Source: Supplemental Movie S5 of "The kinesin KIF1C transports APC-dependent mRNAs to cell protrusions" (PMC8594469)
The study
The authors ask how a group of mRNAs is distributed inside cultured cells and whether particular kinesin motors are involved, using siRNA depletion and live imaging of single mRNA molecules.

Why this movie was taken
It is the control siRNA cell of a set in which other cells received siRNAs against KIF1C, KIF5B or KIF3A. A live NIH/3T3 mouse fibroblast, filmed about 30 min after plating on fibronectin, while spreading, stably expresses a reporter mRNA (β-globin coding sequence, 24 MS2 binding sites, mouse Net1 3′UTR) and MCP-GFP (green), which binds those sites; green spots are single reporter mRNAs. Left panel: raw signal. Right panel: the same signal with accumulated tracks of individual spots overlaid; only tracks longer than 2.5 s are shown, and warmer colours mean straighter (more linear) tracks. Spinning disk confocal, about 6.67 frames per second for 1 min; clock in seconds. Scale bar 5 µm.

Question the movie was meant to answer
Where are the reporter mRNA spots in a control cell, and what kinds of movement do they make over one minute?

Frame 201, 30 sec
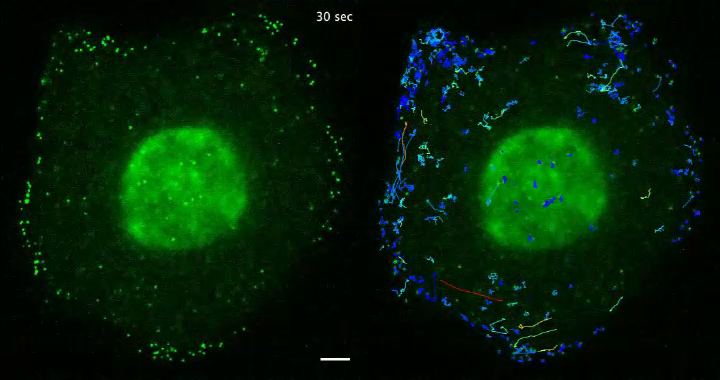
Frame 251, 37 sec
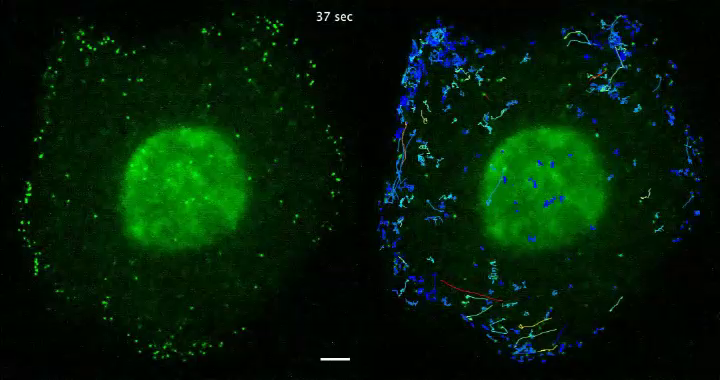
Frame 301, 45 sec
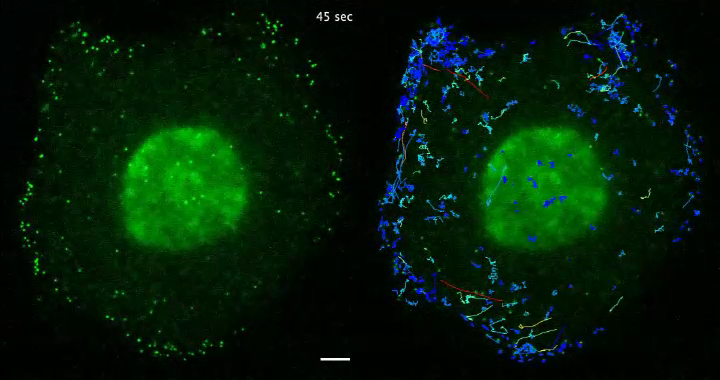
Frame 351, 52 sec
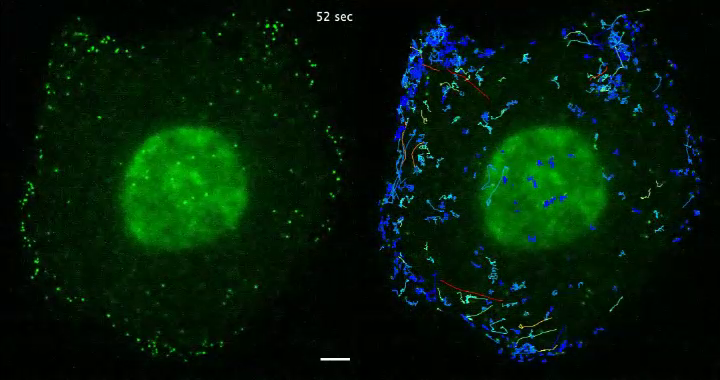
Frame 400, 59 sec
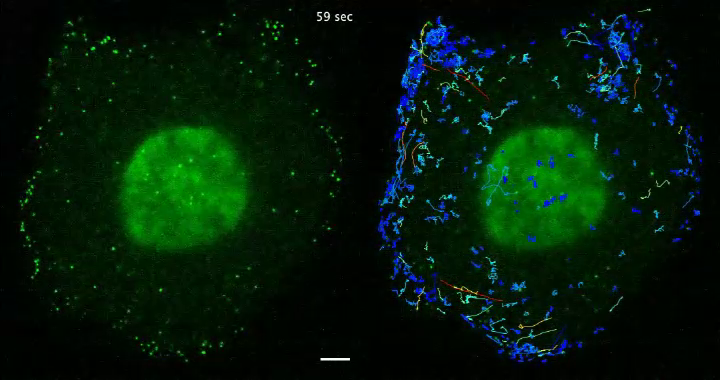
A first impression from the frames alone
A held edge mRNA leaves its cluster and resettles further along the edge. Shown: a transcript that had been sitting at the cluster tip leaves at about 50 sec, runs some 4-5 µm along the edge at about 3 µm/s and stops at a new spot. Most edge mRNAs only jitter. Inference: the margin pool is not a one-way sink. Some transcripts may stay attached to an idle motor, or beside a usable track, and be relocated within the edge without first returning to the interior. It is a single event.

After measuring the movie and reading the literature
A parked edge mRNA moves to another spot
In a spreading mouse fibroblast, one labelled mRNA that had sat at the cell edge for more than 40 seconds suddenly ran about 4.5 micrometres at motor-like speed to another place at the edge and stayed there for the remaining 8 seconds of the movie.

Reporter mRNAs carrying the Net1 3'UTR gather at the edge of spreading fibroblasts, where most only jitter. Did one that was held there really leave and settle elsewhere?

It did, but what moved it is untested: the movie has no motor or microtubule channel. In the raw panel a spot at the tip of the upper-right cluster is held from about 7 s, apart from two half-micrometre steps, leaves at frame 334-335, runs nearly straight and stops at a new place by frame 345, where it stays for the last 8 s. The run is 4.5 µm at 2.8 µm/s, with about 50 nm jitter before and after. The origin falls to background, the destination fills to a similar brightness and neighbours stay put. That rules out a passer-by or two joined neighbours. One measurement went the other way: a wider window gave a dimmer spot after the run. The authors' overlay starts only part way through the run, so it hides the link between hold and run.

The run is oblique, 2.9 µm outward as well as sideways, so it could be a long-delayed last leg of delivery.

It is not unique. Kymographs confirm 6 hold-run-hold moves starting within 6 µm of the edge in 3 of 6 movies: 4 here, 1 in control S1 and 1 in the KIF3A-siRNA cell S8. Only two, both here, are clean at both ends; the other is an 11.7 µm move down the left edge. Control S3, the KIF1C-siRNA cell and the nocodazole cell gave none, but at the pooled frequency the last two should give only about 0.5 and 0.3. Their zeros say nothing about KIF1C or microtubules.

A microtubule motor is the best explanation for the main event: its speed lies in the range measured for mRNA moving with KIF1C, and directed tracks in this system need microtubules and KIF1C. Against one common cause, the other edge events are mostly sideways or slightly inward, and several are slower. Pause, released anchor and idle motor cannot be told apart.

The paper plots whole tracks by displacement, linearity, duration and speed and calls edge clusters stably anchored; I found no account of departures. Reversible docking is known for dendritic mRNA, and protrusion RNAs are known to be mostly static with some short runs. What remains is a modest new case: reversible holding of this reporter at a fibroblast edge. Needed next: sparse photoconversion of edge mRNAs with a KIF1C or microtubule channel, and departures per held spot in many cells.

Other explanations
1. Another mRNA passes by, or two neighbours are joined: rejected for the main event; origin falls to background and the moving spot is seen in every frame; under 2%.
2. How the mRNA was held, given motor-driven movement (these are exclusive and share that 80%): a long pause in an outward delivery (about half; for: outward component; against: more than 40 s with about 50 nm jitter); release from an anchor with new motor capture (about a third); an idle motor that stayed attached (the rest). The movie cannot choose between them; the first reader's idle-motor idea is untested.
3. Riding on an organelle or a sliding microtubule: not tested, no such channel; about 15%.
4. Drift, edge retraction or compression: neighbours stay put, no duplicated frames; under 1%.
5. The spot is a small multimer rather than one mRNA: not excluded; copy number was not calibrated.

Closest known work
Nearest: PMC8594469 (source, opened in passages and figures): same reporter and directed runs; it calls edge mRNAs stably anchored and I found no departures described. What is left as new: visible departures from edge holds ending in a new hold near the edge, 6 events in 3 cells.
PMC6639073 (opened, passages; protrusion RNAs): most RNAs static or oscillating, a small subset with short directed movements; same mRNA family, no hold-run-hold found in passages read.
PMC6639396 (opened, passages; Rgs4 in dendrites): mRNAs are not irreversibly anchored; they dock, undock and show interrupted runs. Same principle; neurons, another mRNA.
PMC12002053 (opened, passages; KIF1C-CNBP): about 5% directed tracks and a suggested anchoring switch; no departures found.
PMC10256740 (opened, passages; MBNL with KIF1Bα/KIF1C): mostly anchored granules with rare directed motion in myoblasts; granules of another protein.
PMC11294625 (opened, passages; KIF1C condensates): KIF1C protein exchanges within seconds; mRNA relocation not found.
PMC9804286 (opened, passages; axonal β-actin mRNA): rest and run states and docking; neurons.

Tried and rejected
The nearest-peak forward track from frame 334 hopped to a neighbour at (266,20) and was discarded. The peak list in a check was empty through a coordinate error. All S5 tracker events with both holds were re-checked on kymographs: frames 78-135, first left uncounted, is real. Frames 219-233 ends beside a dim spot already present, and frames 271-277 leaves a second spot at its origin and wanders afterwards, so only frames 334-345 and 78-135 are clean on both sides. S1 356-361 follows a hold of only 3.4 s and starts 5.9 µm inside the edge. Rejected: S6 frames 39-45 (a spot arriving from further inside), S1 frame 234 (passes through), S2 candidates (no clear run). S3 candidates are real or possible departures but 9-14 µm inside the edge and end without a tracked hold. S8 46-73 is a hold-run-hold 8.9 µm inside, not edge. No rate comparison between siRNAs is made. The tracker loses spots in dense clusters, so counts are minima.

